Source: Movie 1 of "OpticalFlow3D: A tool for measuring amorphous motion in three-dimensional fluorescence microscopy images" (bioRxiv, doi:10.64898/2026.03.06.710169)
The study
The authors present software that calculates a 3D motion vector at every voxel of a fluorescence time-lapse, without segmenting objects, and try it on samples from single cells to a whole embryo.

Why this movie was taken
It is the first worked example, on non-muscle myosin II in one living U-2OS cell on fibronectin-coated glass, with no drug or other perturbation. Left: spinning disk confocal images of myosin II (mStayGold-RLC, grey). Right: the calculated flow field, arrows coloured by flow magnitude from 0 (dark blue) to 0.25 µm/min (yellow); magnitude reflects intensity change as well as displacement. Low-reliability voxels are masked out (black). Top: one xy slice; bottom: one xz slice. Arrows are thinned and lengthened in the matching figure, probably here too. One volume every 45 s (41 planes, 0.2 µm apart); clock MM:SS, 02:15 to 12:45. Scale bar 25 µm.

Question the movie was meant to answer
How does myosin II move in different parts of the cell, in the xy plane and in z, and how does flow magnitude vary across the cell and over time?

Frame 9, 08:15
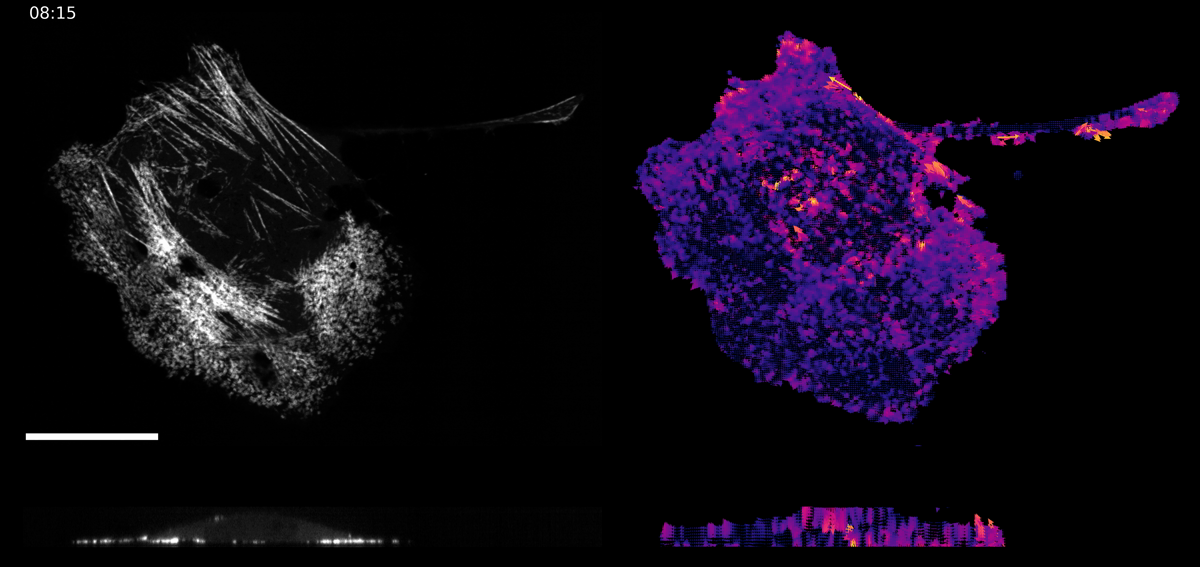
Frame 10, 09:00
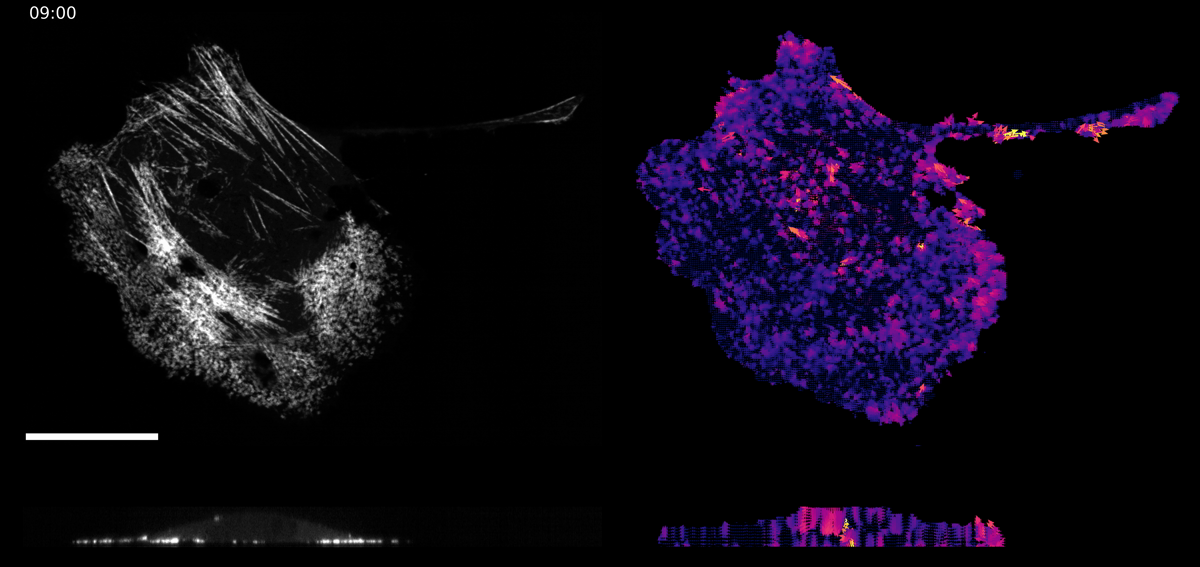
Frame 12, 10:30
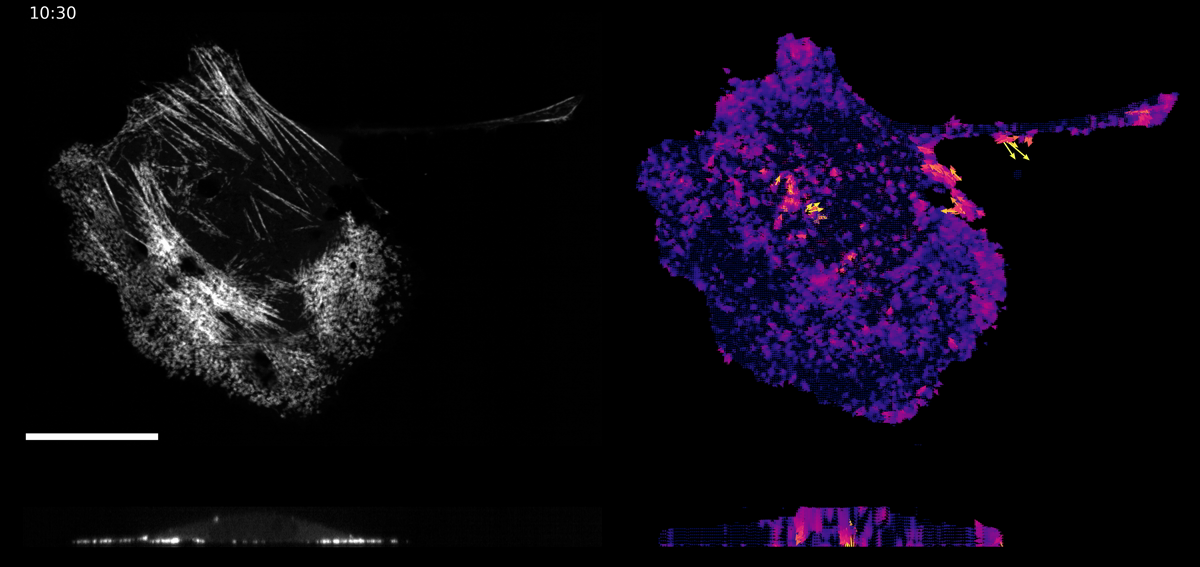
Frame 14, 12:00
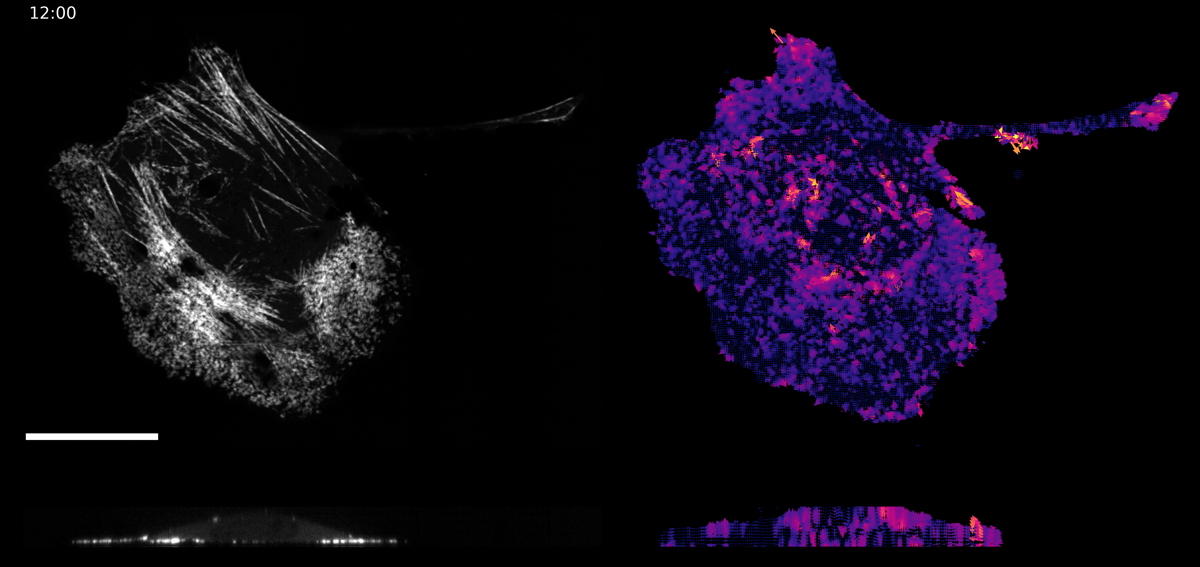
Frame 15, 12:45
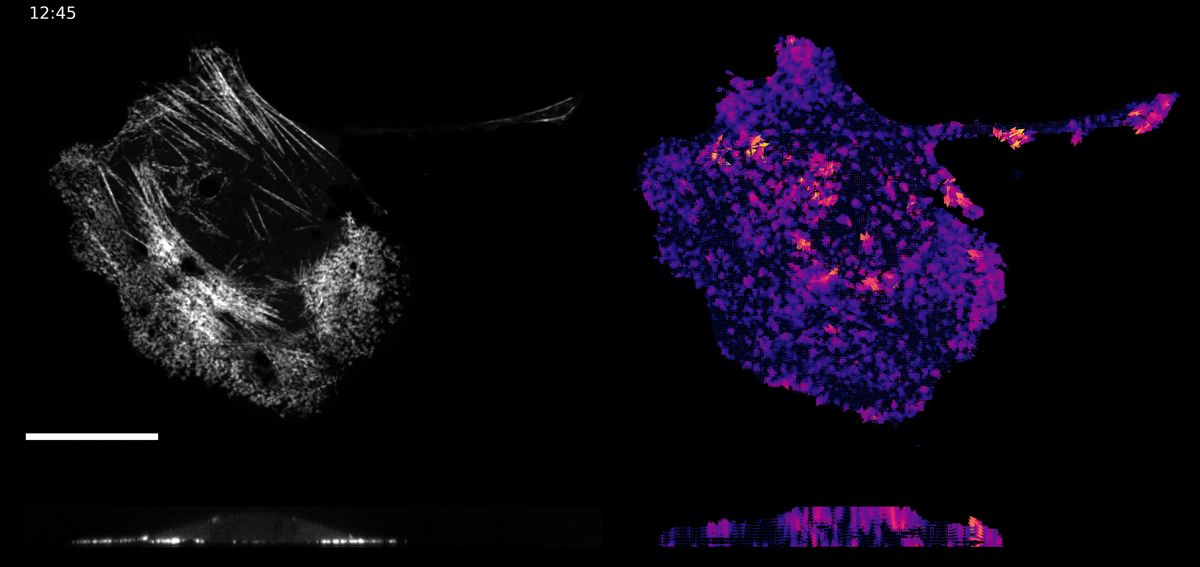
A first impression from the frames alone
A curved border of the myosin network loses signal as its flow rises. From 10:30 flow increases along a curved band facing the myosin-poor centre and later tightens into compact patches. Myosin there dims by about a sixth from 09:00 to 12:45 according to the notes, while the bundles do not shift and the outer lamella does not dim. This suggests localised filament disassembly or lifting of the ventral network near the nucleus, rather than sliding. It appears while most other regions have slowed.

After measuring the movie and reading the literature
Inner myosin border fades late in one cell
In one spread human cell, most of the border of myosin facing the myosin-poor centre lost about 10-25% of its signal in under four minutes, and a small part of that border was also creeping slowly away from the centre.

This cell's thick myosin bundles and lamella enclose a myosin-poor centre, under the nucleus at the xz line shown. The finding says that the border facing this centre dims late while flow rises, without sliding, and proposes disassembly or lifting. The tests that would decide the mechanism (z-sum of the whole border, FRAP, a ROCK readout) cannot be run on this movie.

The dimming is real in this one cell. Tracing the border into 18 segments, 14 lose more than 10% between 09:00 and 12:45, against 5 and 3 in earlier windows. Ten contiguous segments lose 11-26%, and all ten exceed their own earlier flow. The whole cell loses 3%, and the outer right lamella brightens.

Several measurements go against the reader's version. The chosen baseline is the quietest moment of the whole cell. The fringe beside the bundles has been dimming since the first frame; only the strip in the gap starts late. The left bundle dims too. Between segments, dimming and flow rise are uncorrelated.

The claim that bundles do not shift is wrong at the inner edge. The front strand moves about 0.7 um away from the centre over the movie while the core stays nearly still, in agreement with the outward vectors in Fig. 2B. Late outward movement is seen in only 5 of 18 segments. I had thought that it sped up; two other measurements disagree, so I withdraw that.

Is myosin lost, moved or lifted? Discs of increasing size around the border still lose signal, with no ring gaining, so nearby redistribution is unlikely. On the only xz line, the ventral peak loses roughly 20-30% while controls hold, with too little height change to explain it; the whole column, mostly cytoplasm, falls 7%. This favours loss over lifting, but samples only the fringe's upper rim.

Flow is not independent proof of movement. Fading a real frame by 4.5% per step creates 0.06-0.07 um/min of apparent flow at the border, comparable with the real values recalculated in plane. The paper says that magnitude mixes motion and intensity, and Fig. S1 shows that magnitude is less accurate than direction.

Similar patchy dimming occurs in the one other cell measured, Movie 2. Arc fusion and fibre disassembly are established in U2OS cells. The best reading is routine remodelling: seen, a late net loss of myosin signal along most of one border, with local creep; untested, whether filaments disassemble and why.

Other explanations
(a) Lifting out of the slice, one half of the first reader's reading: about 10%. For: a small upward shift at y=258; the whole-column sum falls only 7%; simulated lift of 0.04 um per frame gives similar magnitude. Against: the fitted ventral signal is lost, and the shift is too small. Most of the border has no z data.

(b) Sliding or compaction with conserved myosin: about 5%. For: front strand displacement. Against: losses persist in discs out to 90 px, 17 um, with no gaining ring, and the strip fades without moving.

(c) Bleaching with uneven resupply: about 15%. For: dimming is widespread late. Against: cell signal rises until frame 10 and falls only 3%, outer lamella brightens, so uniform bleaching fails; uneven exchange is not excluded.

(d) Flow rise entirely an intensity artefact: about 5% for the whole band. For: fade control, strongest for the right strip. Against: real edge motion on the bundle side and no segment-wise correlation.

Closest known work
Nearest opened: PMC4714978 (passages). U2OS arcs fuse into thick bundles during centripetal flow, and non-contractile fibres are disassembled. Same: strands approaching a thick bundle, selective fibre loss. Differs: here the strand moves away from the centre and only myosin is seen. Left as new: only the timing and place, a late fade along the inner border in one cell.

PMC7877910 (passages): myosin IIA pulses and initially transient cortical stress fibres under the nucleus in U2OS. Same: short-lived ventral actomyosin near the nucleus. Differs: centred on assembly.

PMC3396643 (passages): myosin filaments flow rearward and coalesce into large stacks, studied with blebbistatin and electron microscopy in REF52 cells. Differs: no inner border loss in the passages read.

PMC7109629 (not opened, abstract only): myosin II stack formation and arc fusion.
Searches found no report of this coincidence; coverage is open papers only.

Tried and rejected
Withdrawn from the first version: that the strand's outward motion accelerates late. Peak tracking suggests about 0.055 then 0.085 um/min, but the segment test gives a slower late rate at 105-125 degrees (0.3-0.7 px in five intervals against 1.7-2.3 px in nine), and gradient matching gives 0.6 px in five intervals against 1.7 in nine.
Uniform bleaching or focus drift: rejected.
Exact colour-map inversion: three maps fit poorly, so a red-channel proxy is used.
Absolute intensity change as predictor of flow over tiles: rho 0.31 late, 0.05-0.21 before; over border segments -0.14.
Gaussian fits at x 207-225 failed and were not used.
Synthetic 3D fade, lift and slide all give comparable magnitudes, so displayed magnitude cannot decide the mechanism.

